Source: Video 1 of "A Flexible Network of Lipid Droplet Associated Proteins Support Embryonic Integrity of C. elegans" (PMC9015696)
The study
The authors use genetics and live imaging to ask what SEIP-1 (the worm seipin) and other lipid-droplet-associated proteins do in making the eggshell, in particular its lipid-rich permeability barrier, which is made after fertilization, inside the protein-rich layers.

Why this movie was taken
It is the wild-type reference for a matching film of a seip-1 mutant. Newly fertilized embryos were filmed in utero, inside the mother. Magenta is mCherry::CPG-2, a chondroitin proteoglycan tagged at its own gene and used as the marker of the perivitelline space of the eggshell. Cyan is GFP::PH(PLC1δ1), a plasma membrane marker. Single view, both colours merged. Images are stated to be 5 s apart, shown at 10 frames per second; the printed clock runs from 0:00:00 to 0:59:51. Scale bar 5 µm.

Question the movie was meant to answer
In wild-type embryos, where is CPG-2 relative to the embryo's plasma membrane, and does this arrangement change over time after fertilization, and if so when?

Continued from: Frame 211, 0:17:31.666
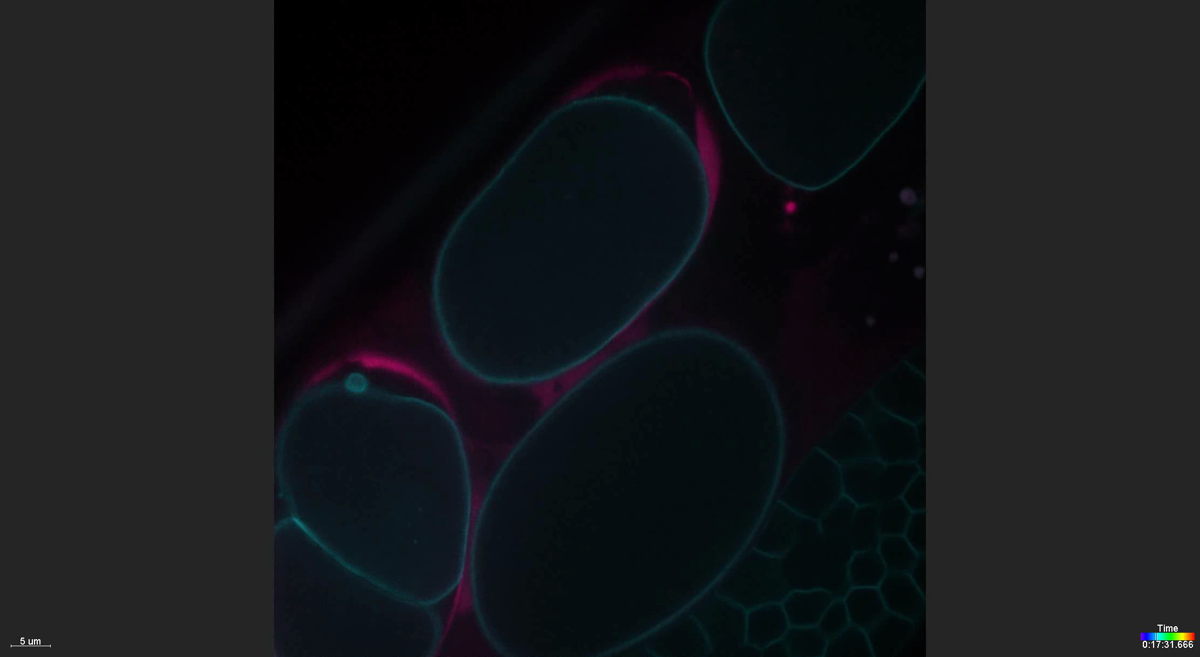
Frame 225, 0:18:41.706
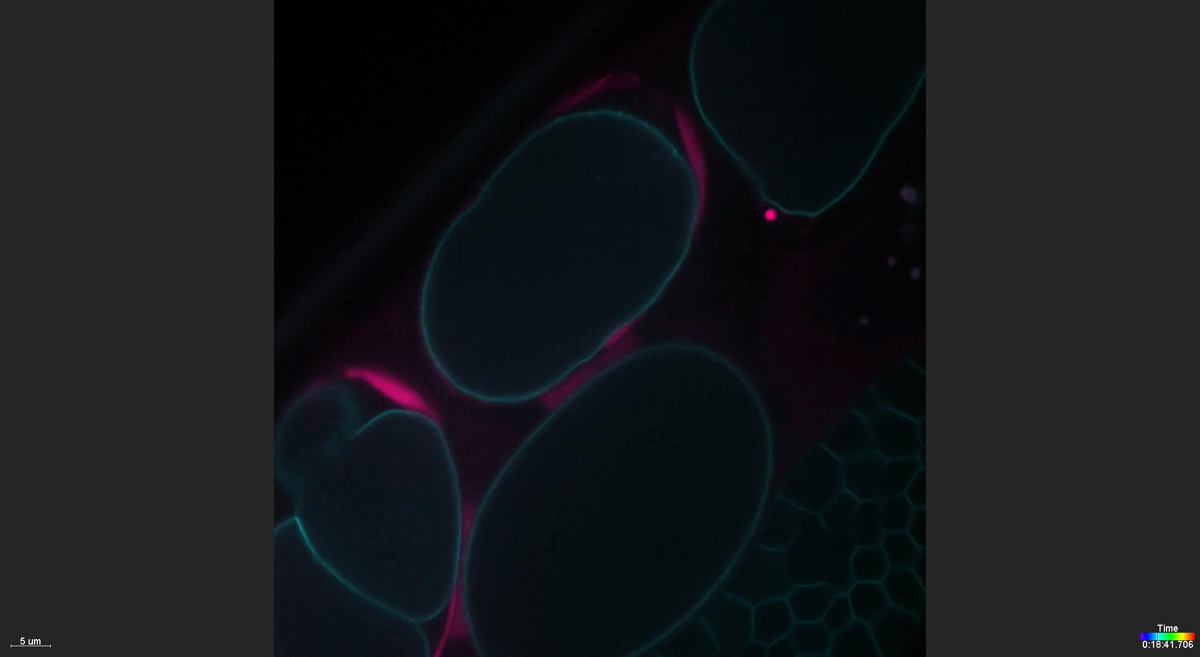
The AB-like cell has entered cytokinesis, which supports the earlier reading of anaphase. A furrow appears at its flattened outer surface within about 30 seconds and deepens into a sharp cleft between two bulging shoulders. The partition is not complete, and the outer daughter is blurred, so the division axis is probably tilted through the plane. The presumed polar body is lost from view as the furrow begins.

CPG-2 thickens from a thin arc into a wedge above the cleft and the sharper shoulder, while little follows the membrane inward. The dark space seen earlier narrows over the shoulder as that daughter bulges outward, but persists between the wedge and the cleft. This fits matrix displaced by the daughters within an outer space, with a barrier or simply slow, viscous matrix keeping it out of the cleft, although the tilt may contribute.

The undivided embryo develops shallow opposed indentations in the last 20–40 seconds, and CPG-2 brightens in the one facing the former youngest embryo. This may be the onset of first cleavage, but its earlier furrow relaxed, so only a lasting partition would settle it. The incoming cell's tip advances, becomes slightly irregular and reaches a bright CPG-2 particle outside its membrane. The former youngest embryo is unchanged.

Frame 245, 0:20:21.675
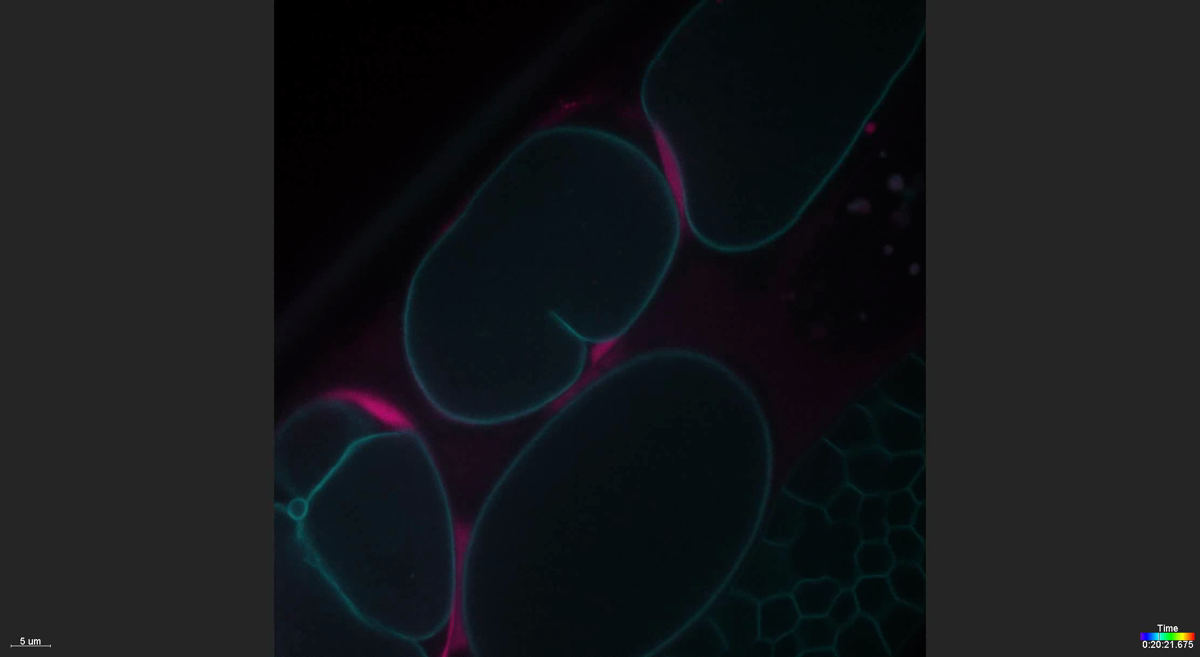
The undivided embryo is now in what is probably true first cleavage. The furrow facing the former youngest embryo overtakes its opposing notch, which flattens, and within about a minute its two membranes press together into a PH-bright seam that keeps lengthening. The seam does not yet cross the cell, and the earlier pseudocleavage furrow also formed a bright seam before it relaxed, so a seam alone is not proof. The roughly five minutes of smooth, undivided shape in between favour a second, cytokinetic furrow. CPG-2 fills the mouth of the furrow as a wedge but is not detectable in the seam, so membrane apposition probably squeezes it out.

The AB-like cell now shows a continuous partition between its daughters while its sister remains undivided, supporting its AB identity. A small PH-outlined sphere appears beside the three-cell junction and settles there. It is probably the polar body, carried inward with the furrow, although a midbody remnant is possible.

The incoming cell advances and its tip rounds up. Its flank bends around the CPG-2-capped end of the cleaving embryo, suggesting that it is softer than that shelled neighbour.

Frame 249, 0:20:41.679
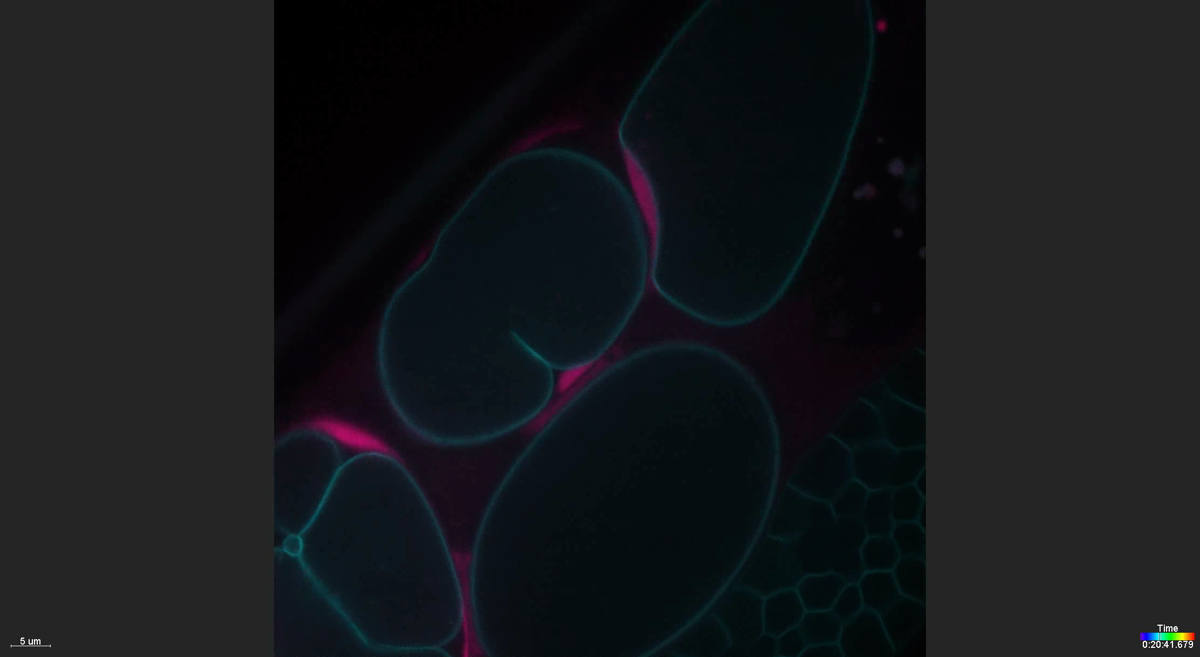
The cleaving embryo's contractile ring keeps closing unevenly. The seam beside the former youngest embryo lengthens slightly, and the opposite flank, which had flattened, indents again. CPG-2 collects there as a thin patch and also enlarges the wedge at the leading furrow's mouth, yet still does not enter the seam. The matrix therefore fills space where the membrane withdraws, but not where two membranes are apposed. The seam ends inside the cell, so division is incomplete.

The incoming cell moves about 10 µm in 20 seconds, too fast for growth, so the mother's uterus or gonad is probably pushing it. Its flank bends into a concave cup around the CPG-2 crescent capping the cleaving embryo, strengthening the idea of a softer, less mature shell. The cleaving and older embryos shift together away from it.

The AB-like daughter in focus rounds its shoulder and its partition straightens, as expected after cytokinesis. The former youngest embryo still lacks a CPG-2-filled gap.

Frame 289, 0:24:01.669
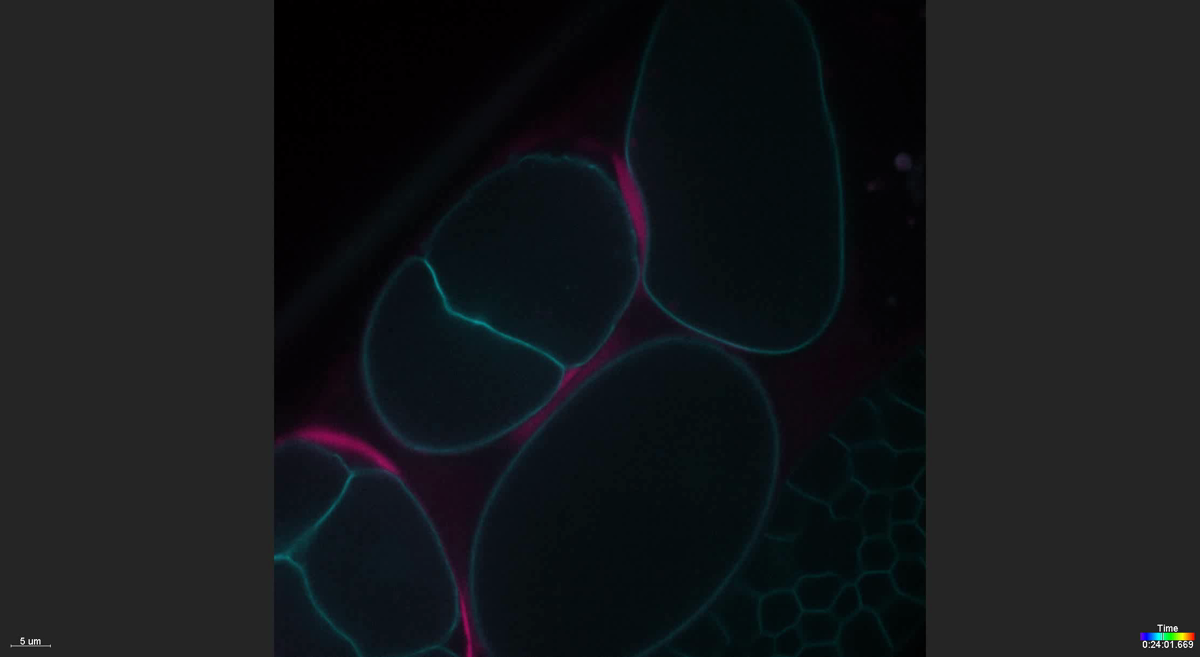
The embryo that had been undivided completes true first cleavage. The lagging furrow deepens into a sharp notch within about 40 seconds and meets the advancing seam by about 100 seconds. The partition then persists and brightens as two PH-marked membranes press together. A bright spot near where the furrows met may be the midbody region. The daughters then push back out toward the shell and the partition kinks, probably from unequal pressure or tension.

The larger daughter, at the CPG-2-capped end, becomes rough and PH-rich while its sister stays smooth. This fits AB and P1, with the rough surface arising at the previously contractile, probably anterior end.

CPG-2 stays out of the partition, and its wedge shrinks as the leading notch closes. The lagging notch held only dim CPG-2, so withdrawal does not always draw in dense matrix.

In the older embryo, CPG-2 spreads into a smoother arc and the presumed polar body disappears, internalised or out of plane. The incoming cell settles against its neighbours; the former youngest is unchanged.

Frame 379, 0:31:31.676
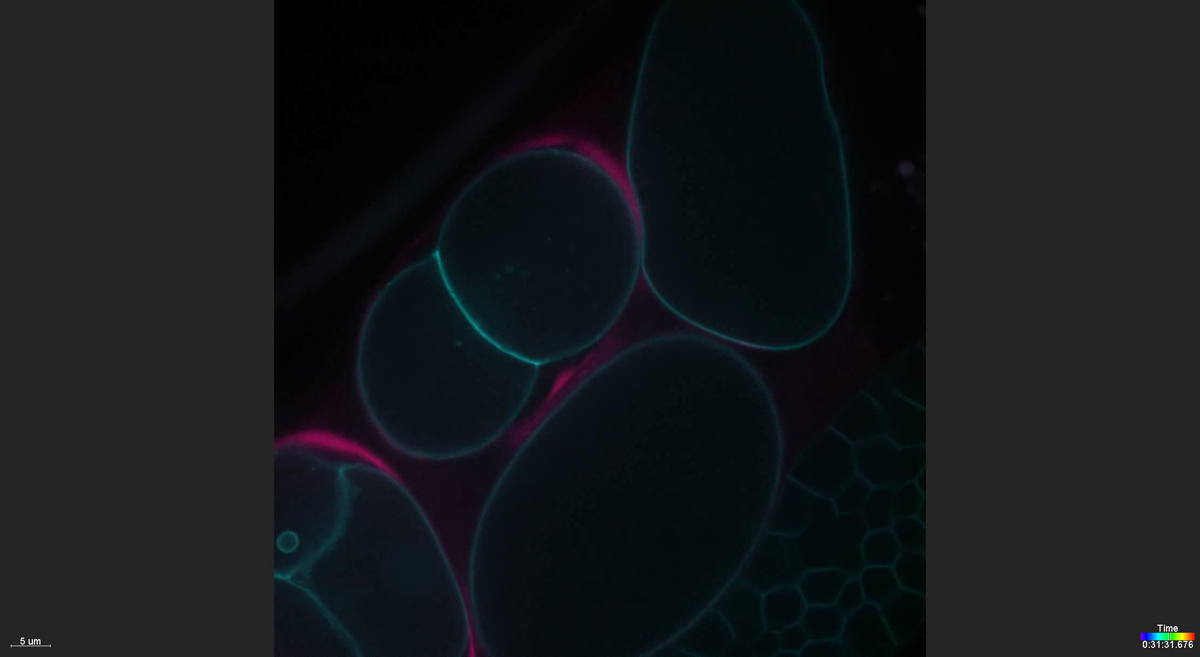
The two-cell embryo's AB-like cell winds down its cortical contraction and then rounds, as the older embryo's AB did before dividing. Its roughness fades within about four minutes, its kinked partition becomes a smooth bow into P1, and by nine minutes after cleavage it is nearly circular. This is probably mitotic rounding.

As AB and P1 round, CPG-2 extends from the side crescent into a cap over AB. It also reappears as a dense wedge where P1's shoulder withdraws, facing the former youngest embryo. This favours matrix filling perivitelline space vacated by the membrane; it still does not enter the partition.

A PH-rich spot on the partition brightens, then leaves it, while small PH puncta appear in both cells. The spot may be a midbody remnant being internalised, but its fate is unresolved.

In the older embryo, a PH-outlined sphere comes into view inside an AB daughter, possibly the lost polar body after engulfment, while the daughters' partition curves. The former youngest embryo remains smooth, without a CPG-2-filled gap. A thin CPG-2 rim now lies directly on its plasma membrane, so some of its matrix may be held there.

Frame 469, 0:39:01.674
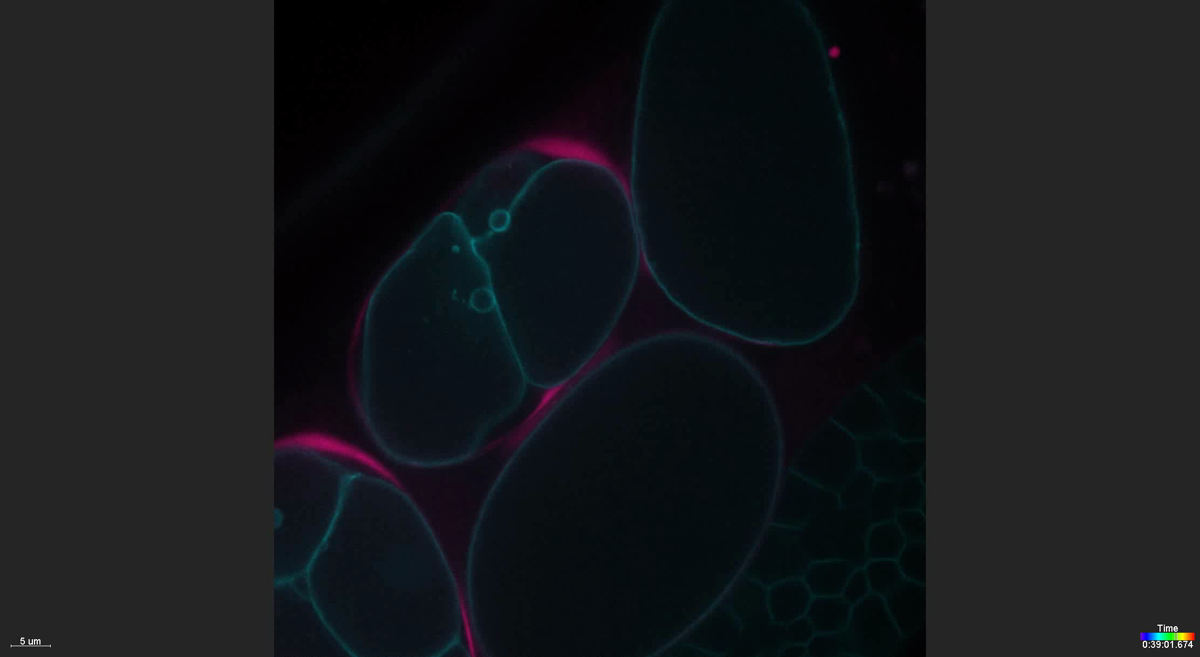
The younger two-cell embryo's AB cell divides about 14 minutes after first cleavage, much as the older embryo's did. AB stays round for over two minutes, then skews and extends along its outer flank. A cleft follows by about a minute and a half, and a partition separates its daughters roughly two minutes after the skew begins.

A PH-outlined sphere, probably a polar body, sits in the cleft beneath the CPG-2 cap, then moves inward along the new partition, as in the older embryo. A second sphere on the P1 side of the old partition is unidentified. P1 stays smooth through AB's cleavage, then elongates, pushes one end past an AB daughter and indents near the former youngest embryo. P1 is probably entering division, known to lag AB, though no furrow crosses it yet.

CPG-2 gathers above the AB cleft and leaves the AB–P1 corner as P1 fills it. A new crescent forms on P1's outer flank, supporting displaceable perivitelline matrix.

In the older embryo, an AB daughter bulges into its sister. The former youngest still lacks a gap or furrow 37 minutes after granule loss, suggesting slow development or arrest. Its CPG-2 rim has strengthened where it coincides with the membrane.

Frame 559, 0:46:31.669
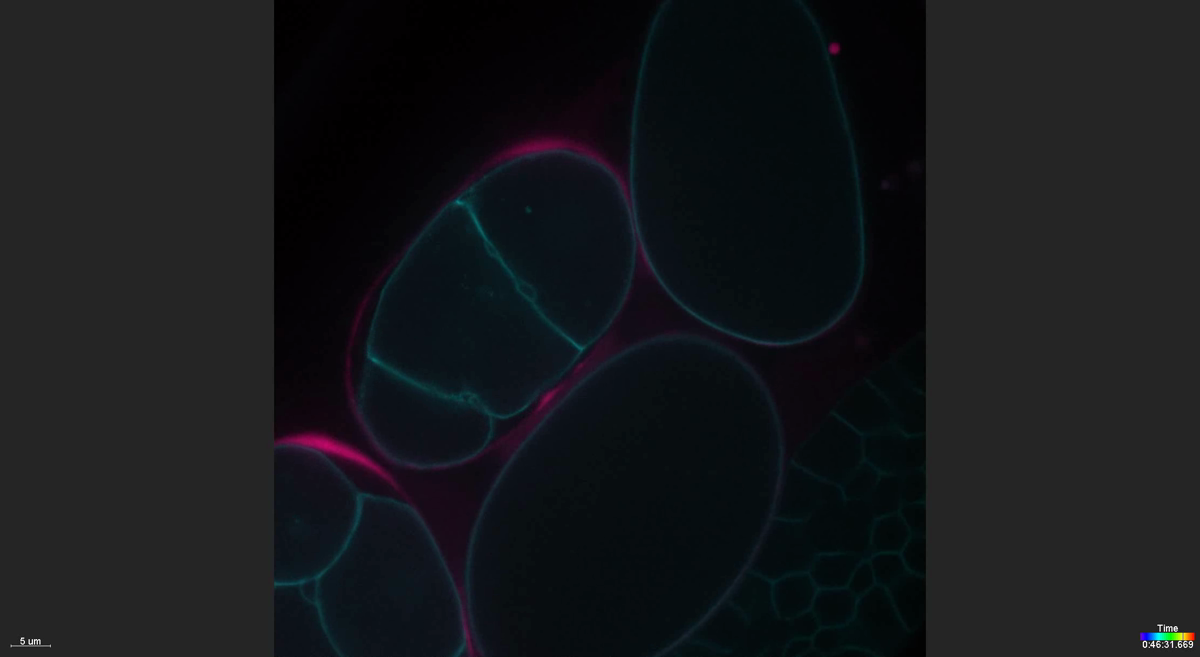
The younger embryo's P1 divides a few minutes after AB, bringing it to what should be four cells, with one AB daughter now out of the plane. Within about 75 seconds a partition cuts off a smaller cell at the end away from AB, fitting the asymmetric division into EMS and P2. P2 is first blurred, then comes into focus, shows a lobed edge and smooths as contact with EMS tightens. The visible AB daughter likewise loses its lobes and spreads along the shell.

The second sphere flattens into a lens within the AB–EMS contact, so it probably lies between the cells. PH puncta inside EMS fade; they could be membrane remnants being degraded.

CPG-2's cap thins into an even arc, and its crescent narrows as EMS and P2 press outward, but a wedge remains at the EMS–P2 notch and none enters the partitions.

In the older embryo, an AB daughter rounds into its neighbour, probably before mitosis. The former youngest, still uncleaved about 44 minutes after granule loss, may be arrested rather than merely slow. Its CPG-2 persists as a thin rim on the plasma membrane, with no dark gap between them, unlike the separated matrix of the dividing embryos.

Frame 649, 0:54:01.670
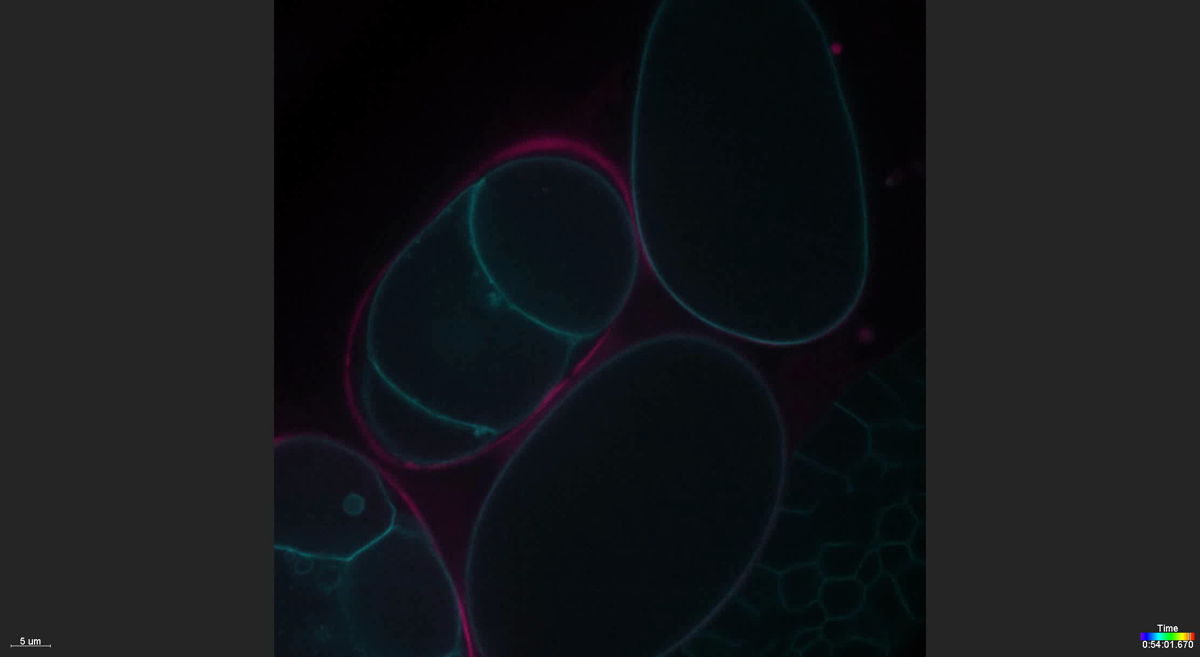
The four-cell embryo settles into closer packing while its CPG-2 evens out into a nearly continuous coat. Within about two and a half minutes P2's indentation beside EMS closes, and the AB daughter's straight contact bows into EMS and stays bowed for the remaining five minutes. This probably reflects greater AB tension or pressure, perhaps with premitotic rounding, but it has not divided. As cells fill the notches, CPG-2 spreads around P2 and along both flanks, outside the plasma membrane, with a dark gap remaining on the outer EMS–P2 flank. The lens between AB and EMS collapses into a PH-rich clump, losing its resolved outline.

In the older embryo, the dense CPG-2 cap thins within about 70 seconds as the AB daughter fills that space, again suggesting displaced matrix. That daughter later becomes more angular without a visible furrow, weakening the premitotic reading. The PH-rich sphere inside it, probably an engulfed polar body, persists.

The former youngest embryo remains uncleaved and gapless.

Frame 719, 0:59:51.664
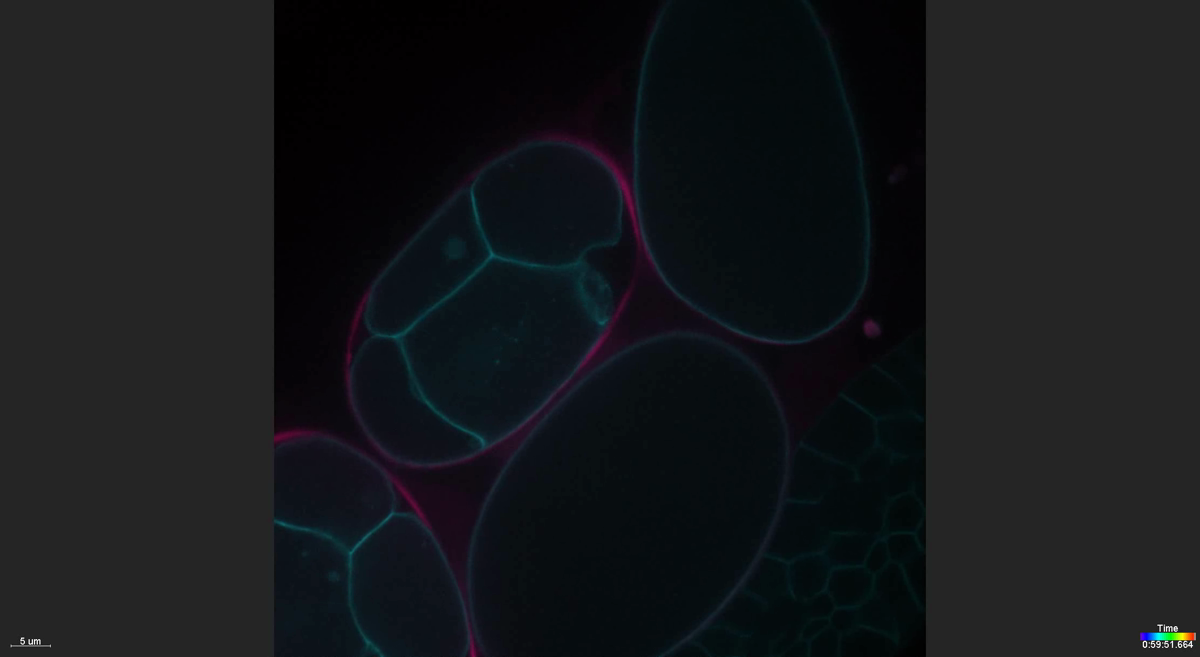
The four-cell embryo's visible AB daughter divides, supporting the earlier guess of premitotic rounding. A notch forms beneath the CPG-2 cap by about 56 minutes and becomes a deep cleft a minute later. The two daughters then separate, and one shrinks in view to a small, PH-textured profile, probably as it slides out of the plane. A further cell appears along the flank between AB and P2. Its boundary with EMS is blurred, then sharp, without a visible furrow, so it is probably progeny of the hidden AB daughter moving into the plane rather than a product of EMS.

The CPG-2 cap shifts toward the cleft side, but only dim CPG-2 lies in the cleft and in the space the shrinking daughter leaves. CPG-2 thus remains outside the plasma membrane, redistributing unevenly. The lens remnant disappears; a PH-outlined ring appears briefly in EMS, possibly internalised membrane.

In the older embryo, contacts sharpen around a three-cell junction and the presumed polar body leaves view. The former youngest remains uncleaved and gapless, with its CPG-2 rim still directly on the plasma membrane.

